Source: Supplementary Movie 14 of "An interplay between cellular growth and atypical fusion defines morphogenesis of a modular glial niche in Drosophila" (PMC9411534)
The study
The authors ask how cortex glia (CG) in the Drosophila larval brain build the net-like structure that surrounds neural stem cells. They follow CG shape, division and contacts with each other during larval life.

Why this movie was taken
It is one of several live recordings of the region where two neighbouring CG clones meet. CoinFLP labels CG at random, early on, with one of two cytosolic fluorescent proteins: GFP or mCherry (called RFP in the figure legend). The larva was 48 h after hatching; the dissected brain was kept in culture medium and imaged by confocal microscopy on the ventral side of the ventral nerve cord. Left panel: merge, GFP green, mCherry magenta, white where both are strong. Middle: GFP alone, grey. Right: mCherry alone, grey. Only CG are labelled. The printed clock runs from 0 to 128 min over 65 frames, about 2 min apart. No scale bar is visible in the frames supplied; whether each frame is one slice or a projection is not stated.

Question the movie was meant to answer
How do the cytoplasms of neighbouring CG clones behave at their border over about two hours?

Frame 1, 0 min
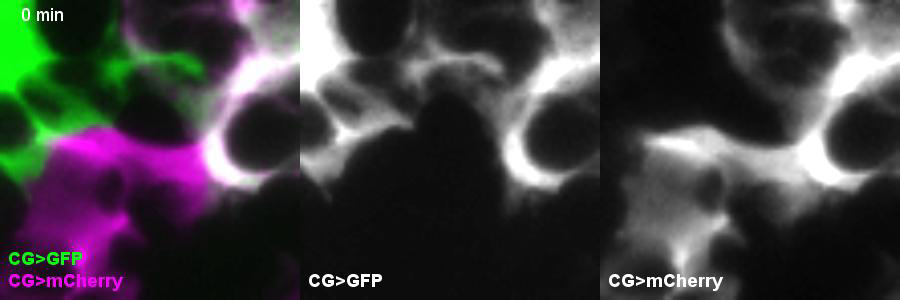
Cortex glia (CG) build a honeycomb around neural stem cells and their neuronal progeny, stretching thin cytoplasm into walls that enclose these unlabelled cells, which appear here as rounded dark spaces. In the larva this net supports the stem cells and keeps lineages apart. CG enlarge as the stem cells reactivate, and are known from other work to replicate their DNA and increase their nuclei. CoinFLP fixes an early choice of GFP or mCherry in each CG, and because both proteins are cytosolic, they show where cytoplasm is continuous. The recording asks whether neighbouring clones stay sealed at their border or share contents.

At 0 min three kinds of territory coexist. A GFP-only clone meets an mCherry-only one, whose broad, dimmer body carries a bright edge along the contact and no detectable GFP, so a barrier probably still separates them. Nearby, the glial wall around a large round cell holds both proteins strongly. That suggests cytoplasm was already exchanged there, although overlapping thin processes, or both label choices within one polyploid CG, could give the same signal. The mCherry wall appears to run from this mixed region into the mCherry-only body, yet GFP fades along it, making this the place to watch for GFP entry.

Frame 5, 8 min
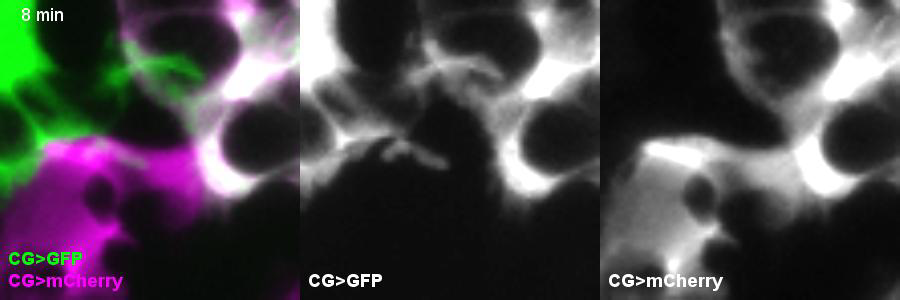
The GFP clone is now probing its neighbour: a CG at the border pushes a fine process along the mCherry wall. A rounded GFP-filled knob appears past the contact by 2 min, thins into a bent finger at 4 min, pulls back to a short lobed stub at 6 min, and by 8 min reaches out further toward the mixed region. Growth, withdrawal and regrowth within minutes suggest an actin-driven protrusion exploring the neighbouring membrane, though nothing here labels actin.

The process is not yet evidence of fusion. Cytosolic GFP normally diffuses through connected cytoplasm within seconds to minutes, but here it stays inside the finger, and the GFP-only clone gains no detectable mCherry. The overlap probably reflects a process lying against, or pushed into, the mCherry cell.

GFP also stops at the same place along the wall beside the mixed region. This weakens my earlier hint of continuity there: a membrane probably separates the two territories.

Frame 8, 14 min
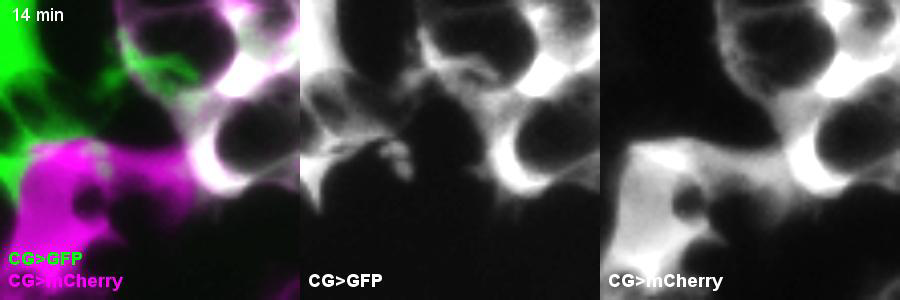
The border stays active but sealed, and the GFP process proves exploratory. The CG pulls it back into a lobed stub by 10 min, sends a thin finger deeper along the mCherry cell at 12 min, and has shortened and thickened it again by 14 min. Such extension and retraction within minutes fits a dynamic, probably actin-based process that has not found a stable hold.

Meanwhile the mCherry cell's broad body fills in, slowly at first and then clearly between 12 and 14 min, while its side facing the GFP clone becomes sharply defined. The wall leading toward the mixed region does not brighten with it, and new mCherry would hardly mature this fast. More likely the cell body is thickening or shifting into the imaged plane, or cytoplasm is flowing in from its brighter parts.

GFP does not spread into this body, nor mCherry into the GFP clone, so the filling gives no sign of exchange between them.

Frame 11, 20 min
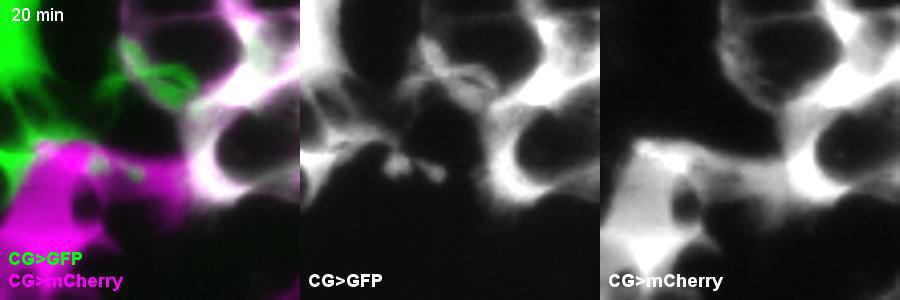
The GFP clone is now advancing on two fronts, and both still look sealed. Along the mCherry wall, the stubby process swells at 16 min, buds a side lobe toward the mixed region at 18 min, and by 20 min has become two GFP-filled knobs joined by a thin neck. This is its furthest reach so far. The knobs probably mark local swelling of one process, although pinching off of a fragment cannot be excluded. mCherry becomes dimmer around the outer knob, as expected if a membrane-bound process takes up space by denting or tunnelling into the mCherry cell.

Next to the mixed region, a second GFP process widens from a loop into a fuller sheet over the wall of a large round cell, without a matching rise in mCherry. That probably reflects glial membrane spreading around the same cell rather than shared cytoplasm.

GFP still does not fill the mCherry wall, and the GFP clone gains no detectable mCherry: close contact and overlap, but no evidence of fusion.

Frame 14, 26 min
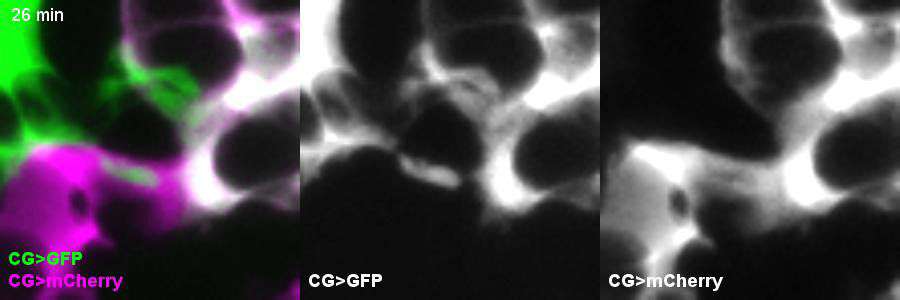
The GFP process now holds together as one finger along the mCherry wall. The two knobs merge into a continuous rod by 22 min, so they were most likely swellings of a single process rather than a fragment pinching off. The finger thins and curves to a new furthest reach near the mixed region at 24 min, then shortens and thickens by 26 min, as if its cytoplasm were drawn back from the tip. Its GFP stays confined, and a faint darker streak in the mCherry along its path still fits a membrane-bound process displacing its neighbour.

The mCherry cell is moving too. Its body spreads past its formerly straight edge into ground the GFP clone occupied, while GFP recedes there. Its interior dims and a dark area opens at its far side, reversing the earlier filling. That probably reflects cytoplasm redistributing or a shift in depth, since no mCherry appears in the GFP clone. The clones are trading territory, still without visible mixing.

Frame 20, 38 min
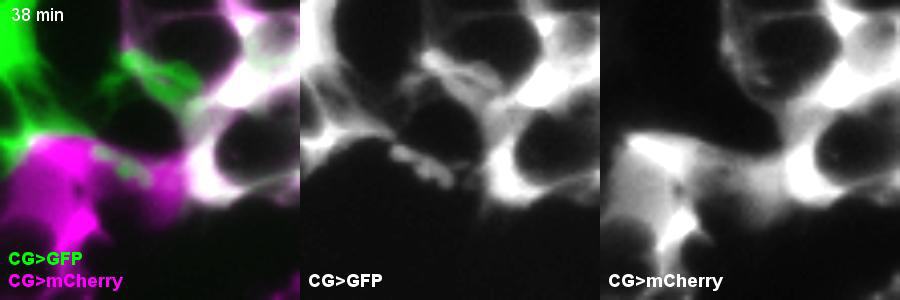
The GFP process now spans most of the mCherry wall and is met by fine GFP threads from the mixed region, yet the contents stay apart. It contracts to a compact rod by 28 min, then lengthens again as lobes and beads. At 32 to 34 min a faint GFP thread rooted in the mixed region runs onto its outer segment. At 36 min it stretches into a thin strand running back to the GFP clone, and a further GFP segment touches the mixed region through fine branches. By 38 min the process is thick and lobed again, leaving only faint GFP threads beside that region. Both sides therefore probably send out processes, and where one ends and the other begins is not resolved.

This bridge joins two compartments that both hold GFP, so GFP alone cannot tell contact from fusion. mCherry is the better test: the GFP clone gains none, which argues against an open connection.

mCherry dims in a spot matching the compact rod at 28 min, and in patches near the lobes later, as expected if membrane-bound GFP cytoplasm displaces its neighbour. Within the mCherry body, the small dark gap narrows and the arm below it brightens, probably as cytoplasm redistributes or the cell shifts in depth.

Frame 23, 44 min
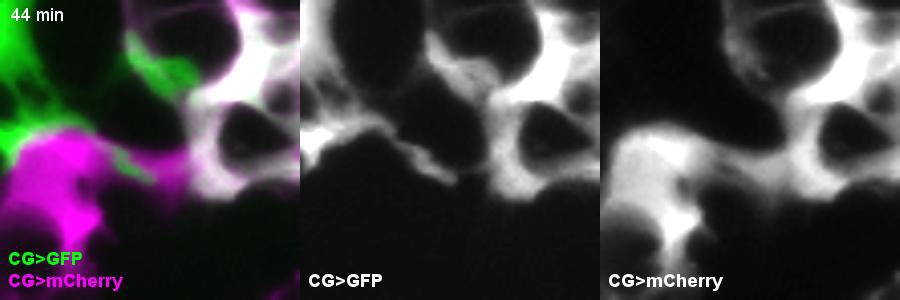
The mixed region keeps its two labels in step, as expected of one shared cytoplasm. In the glial wall facing the mCherry cell, GFP and mCherry fade together from 40 to 44 min and their proportion hardly changes. Meanwhile the wall on the far side of the enclosed round cell thickens with both, a second small unlabelled cell becomes ringed by labelled glia, and the first one's outline turns more angular. Because new structures come into view together, a shift in depth probably explains much of this. Two separate processes stacked there would be less likely to keep the same proportion, although it is not excluded. The lost GFP does not appear in the mCherry wall, so that border still looks closed.

The GFP process bunches up at 40 min while the mixed side holds out faint branched GFP threads. By 42 to 44 min the process is a thin strand meeting or almost touching those threads, with a dim mCherry streak along it, and it now looks continuous with the clone's edge. Meanwhile, the GFP sheet loses its side branch, and the mCherry body's bright edge evens out as its interior brightens, still without detectable GFP.

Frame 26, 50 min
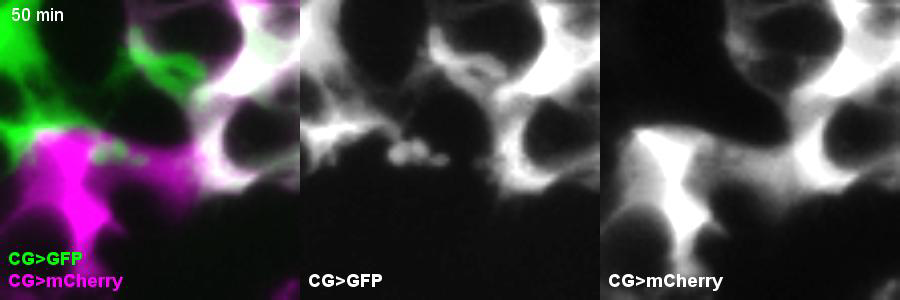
The GFP process loses its reach again. At 46 min it thickens into a branched shape, and a faint GFP thread nearly joins it to the mixed region. By 48 min the thread is no longer visible, the tip has forked and drawn back, and a small GFP stub remains on the mixed side. By 50 min the process is a cluster of rounded knobs. This makes it plausible that the mixed side also sends out fine processes, and shows that even near-touching ones can part without visible spread of GFP.

The mCherry cell changes abruptly between 48 and 50 min: its broad body becomes a bright, narrow-waisted column with dimmer flanks. Cytoplasm may have been drawn or squeezed between neighbouring cells, though a shift in depth could look similar; synthesis would be too slow. The GFP clone's edge sends small prongs over the dimmed flank, more like territory trading than mixing, since the column gains no detectable GFP.

The GFP sheet beside the mixed region opens into a loop, so it too is still remodelling.

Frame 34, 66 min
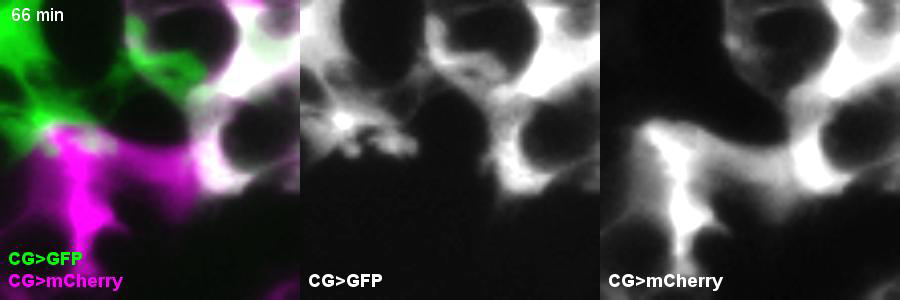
The GFP clone makes another long reach and then withdraws, while a second process begins probing the mCherry column itself. The first process extends in beaded segments from 52 min and nearly touches the mixed region from 54 to 60 min, with faint GFP in the last gap. It then shortens, and by 66 min its lobes are bunched against the clone's edge. Repeated near-contact followed by retreat shows that reaching across is not enough for visible fusion. As GFP leaves, the mCherry wall becomes smoother and brighter, which supports the idea that the process had displaced mCherry cytoplasm. The mixed side now clearly probes too: it sends a slender GFP finger into the wall at 62 to 64 min and has drawn it back to a stub by 66 min.

The second process starts as a small prong of the clone's edge by 52 min, rounds into a knob by 58 min, becomes a slender finger across the column at 60 min and is a knob again by 62 min. GFP stays inside it although it overlaps strong mCherry, so a membrane probably still encloses it. The column gradually narrows, perhaps as its cytoplasm redistributes or shifts in depth, with no mCherry gain in the GFP clone to suggest leakage.

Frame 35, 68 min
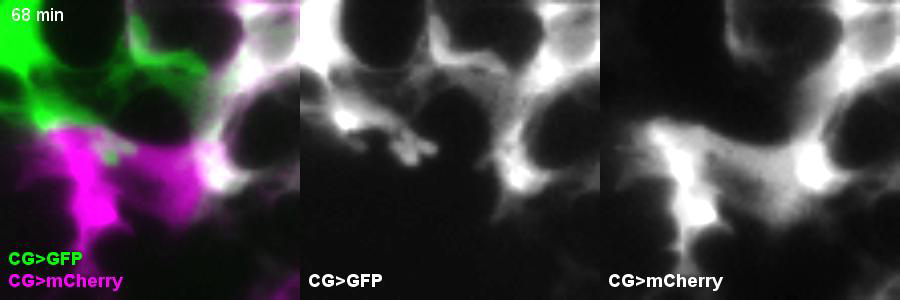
The whole glial net looks different after only two minutes, so part of this change is probably a shift in depth. The GFP sheet around the upper round cell thins to a narrow rim, the mCherry column loses most of its outer flank, and the mCherry wall toward the mixed region becomes broader and brighter. These simultaneous changes should not be read as separate cell movements.

The GFP process nevertheless seems to be probing again: its bunched lobes become a fork with two rounded tips, the farther one extending a little beyond its 66 min position. mCherry is weaker at the lower tip, consistent with enclosed GFP cytoplasm displacing its neighbour.

In the mixed region, GFP and mCherry concentrate together in a compact node, again favouring one shared cytoplasm. Short GFP prongs at its edge may be processes sent from that side. GFP still does not fill the broadened mCherry wall, so the changed view reveals no open connection.

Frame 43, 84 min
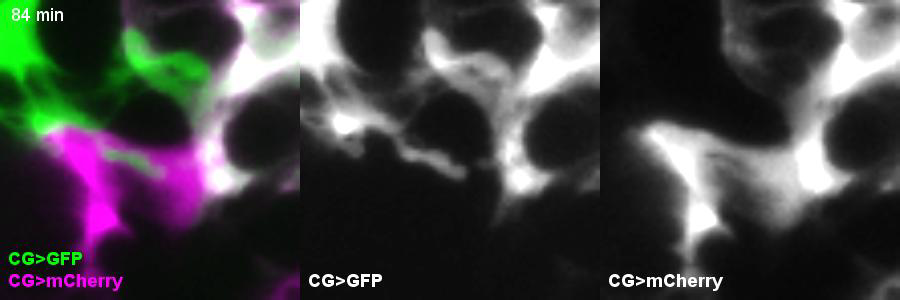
The GFP clone rebuilds its long reach while the mixed side reaches back, and the process still seems to be a sealed compartment inside or against the mCherry wall. The fork bunches into a rounded clump at 70 min. At 72 min the clump sends out a thin finger that points straight at a GFP stub on the mixed side and stops just short of it. From 74 to 78 min the process is a row of lobes, joined to the mixed region by only a very faint GFP thread, and by 84 min it has drawn out into one nearly continuous finger. The lobes were therefore probably swellings joined by unresolved necks, although fragments that separate and rejoin are possible. A dim mCherry streak now runs along the finger, strengthening the case for enclosed GFP cytoplasm displacing its neighbour.

The mixed side shows a GFP bead at 80 min and a short prong at 82 to 84 min, again facing the finger's tip across a small gap. Both sides appear to be probing, yet GFP does not fill the wall between them.

The mCherry column narrows and its edges smooth, as though stretched or losing cytoplasm. The GFP sheet around the upper round cell slowly widens again around a small opening, so its thinning at 68 min did not last, as expected if the view is drifting back in depth.

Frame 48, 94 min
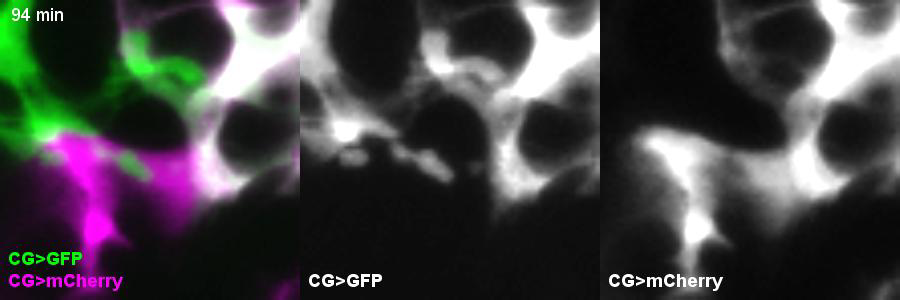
The border keeps probing without opening. The long GFP process thickens and shortens by 86 min, reaches out as a slender finger at 88 min, and at 90 min gathers into a clump with small beads that nearly bridge to the mixed region, where a short GFP prong faces them. By 94 min it has drawn back into a few thick segments. The mixed side's prong is now a faint, seemingly isolated GFP spot, either a swelling on an unresolved neck or a shed fragment.

The second process, beside the mCherry column, also changes: its knob, attached to the clone until about 92 min, becomes an oval with a dark gap behind it. Pinching off is possible, but earlier beads rejoined, so a thin neck is likelier. GFP stays concentrated in these pieces, so they are probably still membrane-bound.

In the mixed region, a faint wall carrying both proteins develops beside the large round cell, setting off a smaller unlabelled space, which probably reflects glial remodelling or a depth shift. The mCherry wall keeps its mCherry and gains no diffuse GFP.

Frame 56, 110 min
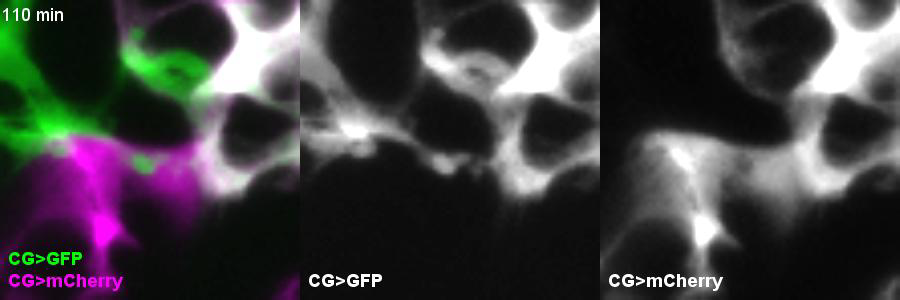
The GFP clone branches its process deep inside the mCherry wall, then draws it back into one finger, still without opening the border. A beaded string nears the mixed region at 96 min, and its outer part becomes a lobed, branching cluster from 100 to 104 min. By 108 min a continuous strand links the clone to a swollen tip, supporting one process with thin necks rather than shed fragments. At 110 min the tip is a compact lobe over a patch of weak mCherry, as expected if it displaces its neighbour's cytoplasm.

The mixed side's faint spot joins its wall as a short prong at 96 min, so it too was probably not a fragment. Small GFP beads bridge much of the gap at 110 min, yet GFP does not spread between them.

The second process rejoins the clone's edge, weakening the pinching-off idea. Beside the mCherry column a broad, dim flank has returned by 100 min, but the dense core itself keeps thinning and a narrow dark slit opens along it. Because the flank was lost in the sudden change at 68 min and returns as the GFP sheet also recovers, drift of the view in depth probably explains it better than cytoplasm flowing back.

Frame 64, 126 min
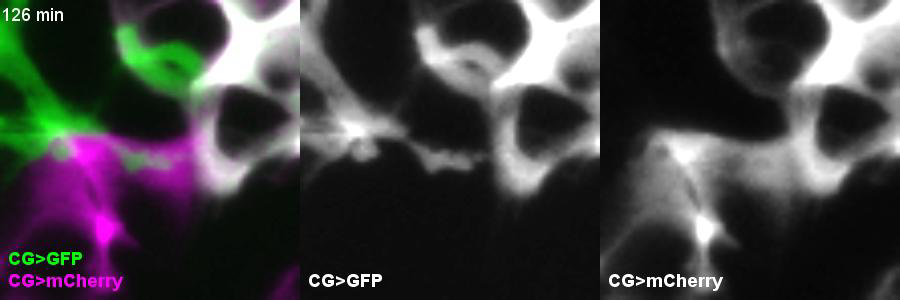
The GFP clone keeps remodelling its long process inside or against the mCherry wall, and two hours of contact still bring no visible opening. At 112 min a thin but distinct GFP strand spans the last gap to the mixed region. At 114 min the process forks, one arm still pointing there, and by 116 min it has gathered into a branched cluster. It breaks into beads at 120 min and compacts by 124 min, and by 126 min it is again an irregular finger pointing at the mixed side. Even a complete-looking bridge brings no mCherry into the GFP clone, so it more likely marks touching processes than an open channel. Such repeated rebuilding fits a process searching without a stable hold.

The second process now sits as a rounded knob exactly where mCherry has a small dark spot, the clearest sign here that enclosed GFP cytoplasm displaces its neighbour. The GFP sheet around the upper round cell also extends, withdraws and re-extends a blunt lobe. It does so along a thin wall that carries mCherry, so the two clones meet and probe along a second border as well.

The mixed region holds both proteins with little change, as expected of an already shared cytoplasm. Its origin was not recorded, and slight exchange below detection remains possible.

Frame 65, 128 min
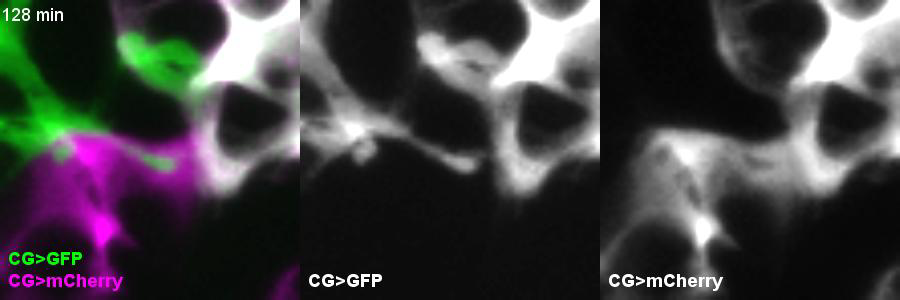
The GFP clone draws its process out once more, and the last frame shows most clearly that it is one continuous extension of the clone. Within two minutes the irregular finger becomes a smooth, slender strand with a swollen tip, and its neck to the clone is now resolved. A faint GFP spur runs from the tip toward the mixed region, but GFP does not spread into the mCherry wall. mCherry is weaker in a streak under the tip and around the rounded knob, again fitting membrane-bound GFP cytoplasm displacing its neighbour. A dark slit widening in the mCherry column contains no GFP, however, so not every mCherry gap marks a GFP process.

Over 128 min, then, these neighbours probe, indent and trade territory while their cytoplasms stay visibly separate. The mixed region probably reflects sharing established before recording, but this movie does not show how it arose.

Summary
Cortex glia wrap neural stem cells and their progeny in thin, joined walls, and cytosolic GFP and mCherry show which parts of this net share cytoplasm. At 0 min a GFP-only clone met an mCherry-only one, beside a region already holding both proteins. From 2 min the GFP clone sent a process along the mCherry wall. It reached, beaded, branched and withdrew repeatedly, touching or nearly touching the mixed region around 30–38, 42–46, 54–60, 74–78, 90 and from about 100 min onward. The mixed side sent out fine GFP processes of its own, and threads from the two sides appeared to meet at 32–36 and 112 min. A second process probed the mCherry column from about 52 min and ended as a rounded knob. mCherry often dimmed where GFP processes lay, suggesting that membrane-bound processes indent their neighbour.

The mCherry cell became a dense column by 50 min, whose core then thinned to the end. Its dim flank vanished with a whole-field change at 68 min and returned by 100 min, so depth drift probably contributes. At 128 min the long process was a continuous strand, and GFP still had not filled the mCherry wall. The motility is probably actin-based, but actin was not labelled.

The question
The movie answers partly. Neighbouring clones probe, overlap and trade territory, but the GFP-only and mCherry-only cytoplasms show no visible bulk mixing in two hours. GFP in the mCherry body and in the wall away from processes stays close to that of unlabelled tissue, and mCherry in the GFP clone does not rise, even after GFP threads bridge to the mixed region. Since both ends of that bridge contain GFP, the missing mCherry is the better evidence that it is contact and not an open channel. The mixed region, present from 0 min, probably reflects cytoplasm shared earlier; its nearly constant proportion of the two proteins supports one compartment. However, its formation was not recorded, and both labels within one polyploid glial cell remain possible. Slow, small or out-of-plane exchange could also be missed.

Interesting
First, mCherry weakens beneath the GFP finger at 26 and 128 min and around the knob at 126–128 min. Processes may invaginate the neighbouring cell, perhaps as a step toward engulfment or fusion. In fly myoblasts, protrusions also extend and retract before fusion, but actin foci there last about 12 min on average before fusion [PMC4256407], whereas here two hours pass without mixing. I am fairly confident of displacement, not of its purpose. Membrane markers with electron microscopy would show whether two membranes separate the cytoplasms.

Second, the long process repeatedly rebuilds along one route, and GFP prongs repeatedly face it from the mixed side (32–42, 48–52, 62–64, 70–72 and 80–98 min). A local adhesion or guidance cue may direct both; confidence is low to moderate, because the wall itself may simply confine them. Imaging adhesion proteins and actin, then disrupting each, would test this.

Third, the mCherry column forms within minutes, its core then thins over more than an hour, and a slit without GFP opens along it by about 100 min and is wider at 128 min. Cytoplasm may flow within the net, or unlabelled cells may squeeze it. Confidence is low because depth shifts; volumetric imaging with photoactivated cytosolic protein and labelled neighbours could decide.

